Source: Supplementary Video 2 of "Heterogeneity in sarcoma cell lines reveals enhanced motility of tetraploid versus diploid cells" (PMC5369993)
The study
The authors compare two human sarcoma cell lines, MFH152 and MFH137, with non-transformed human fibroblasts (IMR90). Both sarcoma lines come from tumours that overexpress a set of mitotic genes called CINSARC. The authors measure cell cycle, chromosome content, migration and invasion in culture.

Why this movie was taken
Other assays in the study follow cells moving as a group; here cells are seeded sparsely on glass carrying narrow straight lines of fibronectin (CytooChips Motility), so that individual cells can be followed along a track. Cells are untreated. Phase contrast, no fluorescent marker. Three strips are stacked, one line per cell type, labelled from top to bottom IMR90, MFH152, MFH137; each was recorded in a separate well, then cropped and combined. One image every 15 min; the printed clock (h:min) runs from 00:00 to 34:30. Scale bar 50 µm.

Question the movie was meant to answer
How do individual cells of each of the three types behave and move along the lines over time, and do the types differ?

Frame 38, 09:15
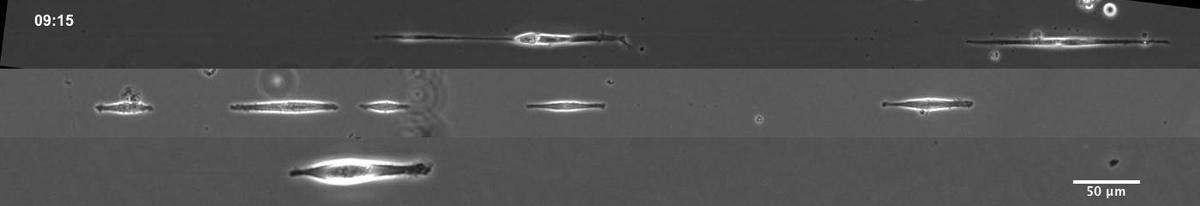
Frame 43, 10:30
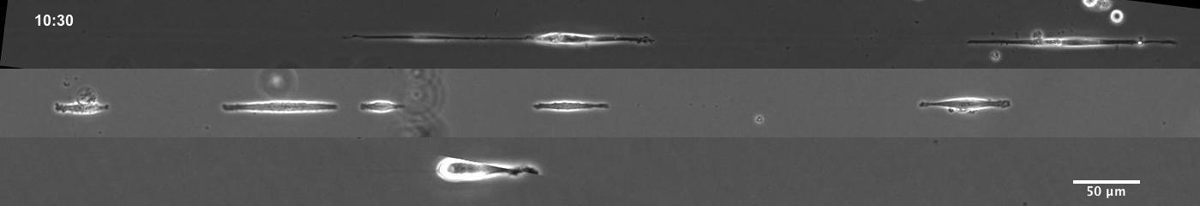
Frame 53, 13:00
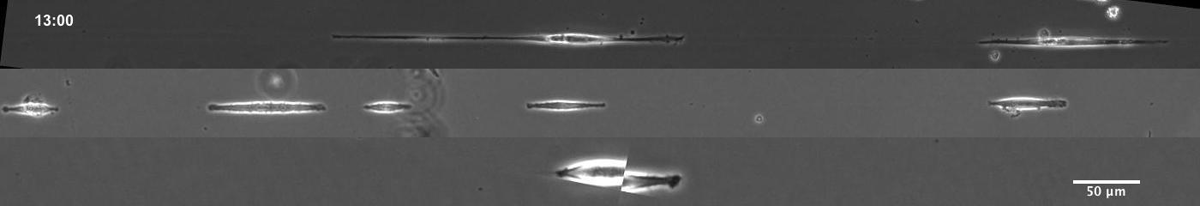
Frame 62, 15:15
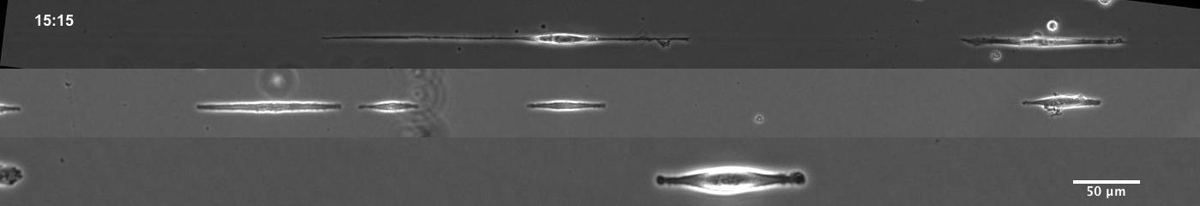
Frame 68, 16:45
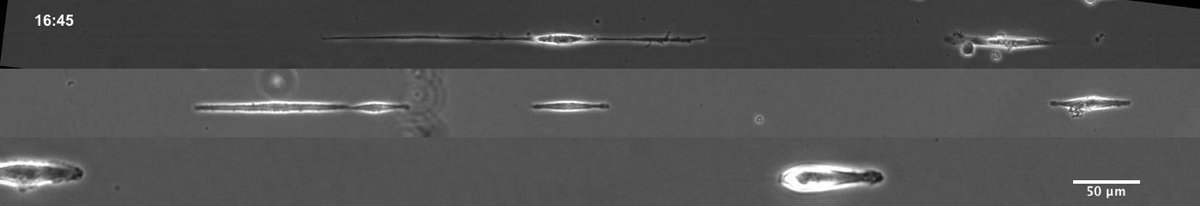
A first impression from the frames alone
A recoiled fibroblast tail regrows to almost the exact spot it lost. Seen: the tail tip stays near one site for almost 9 h, recoils about 42 µm by 09:00, then grows slowly backward while the nucleus and front move on. By about 13:45-14:45 it is back within a few µm of its old anchorage, and it stays near there until about 16:45. The cell pays for this by stretching to about 275 µm and stalling. The whole line carries fibronectin, so stopping at the old site is unexpected. Inference: the tip may follow a retraction fibre, adhesive remnant or remodelled fibronectin left behind. From other work: epithelial cells on lines can be confined by a footprint on ground they have already explored. The notes record regrowth but not the return to the same site.

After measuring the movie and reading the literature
Fibroblast tail regrows to where track fades
In one fibroblast the tail snapped back about 40 µm and then grew back to within about 2 µm of its old anchorage, but that spot lies just inside a stretch where the printed track cannot be seen, so a weak patch in the track could explain the stop without any memory of the old site; the cause is untested.

The return is real, but it is one large event in one of two IMR90 cells. The left fibroblast holds its tail tip at 321 px (median, frames 18-35), loses about 40 µm between frames 36 and 37, then regrows rearward at about 9 µm/h. In frames 55-69 the median is again 321 px; fixed marks move about 0.5 to 3 px. There is a pause near 330 px, and the last 8 µm is a faint filament that stricter thresholds miss. Smaller early losses also ended at 319-321 px.

The reader called the stop unexpected because the whole line carries fibronectin. The pixels do not show an even line. The print is a faint dark stripe over most of the strip, but its contrast is about zero from 260 to 340 px and returns at 340-360 px. The blank stays in place whatever the cell's distance. The tail's resting places are the edge of the blank (344 px) and points 7 and 14 µm inside it; in frame 64 the tip bends sideways there. The second fibroblast also thrusts three times to one limit about 17 µm inside another blank. Inference: the tail regrows until good track gives out.

Several measurements speak against that. The same cell later crossed the blank at about 34 µm/h without pausing, so the patch is at most weak. All three plateaus of the front, and one of the tail, lie on visible track, so ends also stop without a blank. The old site lies inside the blank, not at its edge. Both blanks adjoin fibroblasts, so the cells could have made them. I put this reading at about one half.

Memory of the old site is weaker still. None of three other recoiled ends stopped at its lost site: the cell's own front stopped short, and both ends of an MFH152 cell regrew without stopping there. The tail itself later settled 17 µm short. No residue is visible in the vacated stretch, though the same measure finds the fragment left by the front. Length does not set the stop, since the site is held from about 114 to 293 µm.

The source paper uses the lines only for speed. The nearest work, footprints on lines (PMC8257581), concerns whole-cell reversals of epithelial cells. What is seen is one tail's return; its cause is untested. The needed test is labelled fibronectin, scoring where many tails stop on intact and broken track.

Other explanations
1. Own footprint or remodelled fibronectin (first reader's idea; about 25%). For: repeated returns to 319-321, then a second return to about 344. Against: 0 of 3 other recoiled ends stop at their lost site; the tail itself stops 17 µm short later; the cell later crosses the site without pausing; in PMC8257581 the explored domain grows with each visit, which is not seen in frames 18-69. Not excluded: fibronectin is unlabelled, and the blank itself could be cell-made.
2. Membrane remnant or retraction fibre as guide (about 8%). Against: no dark residue at 316-340 px in frames 37-42, while the same measure finds the front's remnant at 600-665 px (-2.5 to -9.8, against -0.8 to -1.7 before). For: the thin filament of frame 54; a fibre below resolution is possible.
3. Chance or a limit of length and tension (about 15%). For: stalls occur elsewhere on visible track, and the cell stalls at about 275-290 µm. Against a length limit: the tip sits at 318-323 px at lengths from about 114 to 293 µm before frame 70.
4. Drift, splice or detection artefact (about 2%): fixed marks, no repeated frames, four thresholds; only the faint last 8 µm is threshold-dependent.

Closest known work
Nearest: PMC8257581 (opened by passages): MDCK and Caco2 on 1D fibronectin lines leave long-lived footprints and reverse at the edge of visited ground; milder in RPE1. Same: behaviour on lines tied to earlier occupied ground. Differs: whole-cell reversals with growing amplitude, not a regrowing fibroblast tail.
PMC11062138 (opened by passages): review of 1D migration; protrusions at both ends, rear protrusions, direction reversals, and responses at fibronectin density steps. Same: a regrowing rear is ordinary. Differs: no return to a site in the passages read.
PMC7511357 (opened by passages): cells bridge fibronectin gaps, filopodia first at 6-8 µm, often failing at larger ones; HUVEC, and BJ-5ta fibroblasts. Same: filament first, then filling. Differs: known gaps.
PMC10431708 (opened by passages): cancer-associated fibroblasts leave β5-integrin-anchored tracks that cancer cells follow. Differs: read by other cells; no residue seen here.
Left as new: only one tail returning to one site, cause untested.

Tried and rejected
Visible tail remnant (none; positive control found). Length limit (site held at very different lengths). Halo or cell-proximity account of the blank (position-locked). Hard non-adhesive gap (crossed without pause). Track visibility in the two sarcoma strips: too noisy to use. The idea that ends stop only at blanks (refuted: front plateaus lie on visible track).

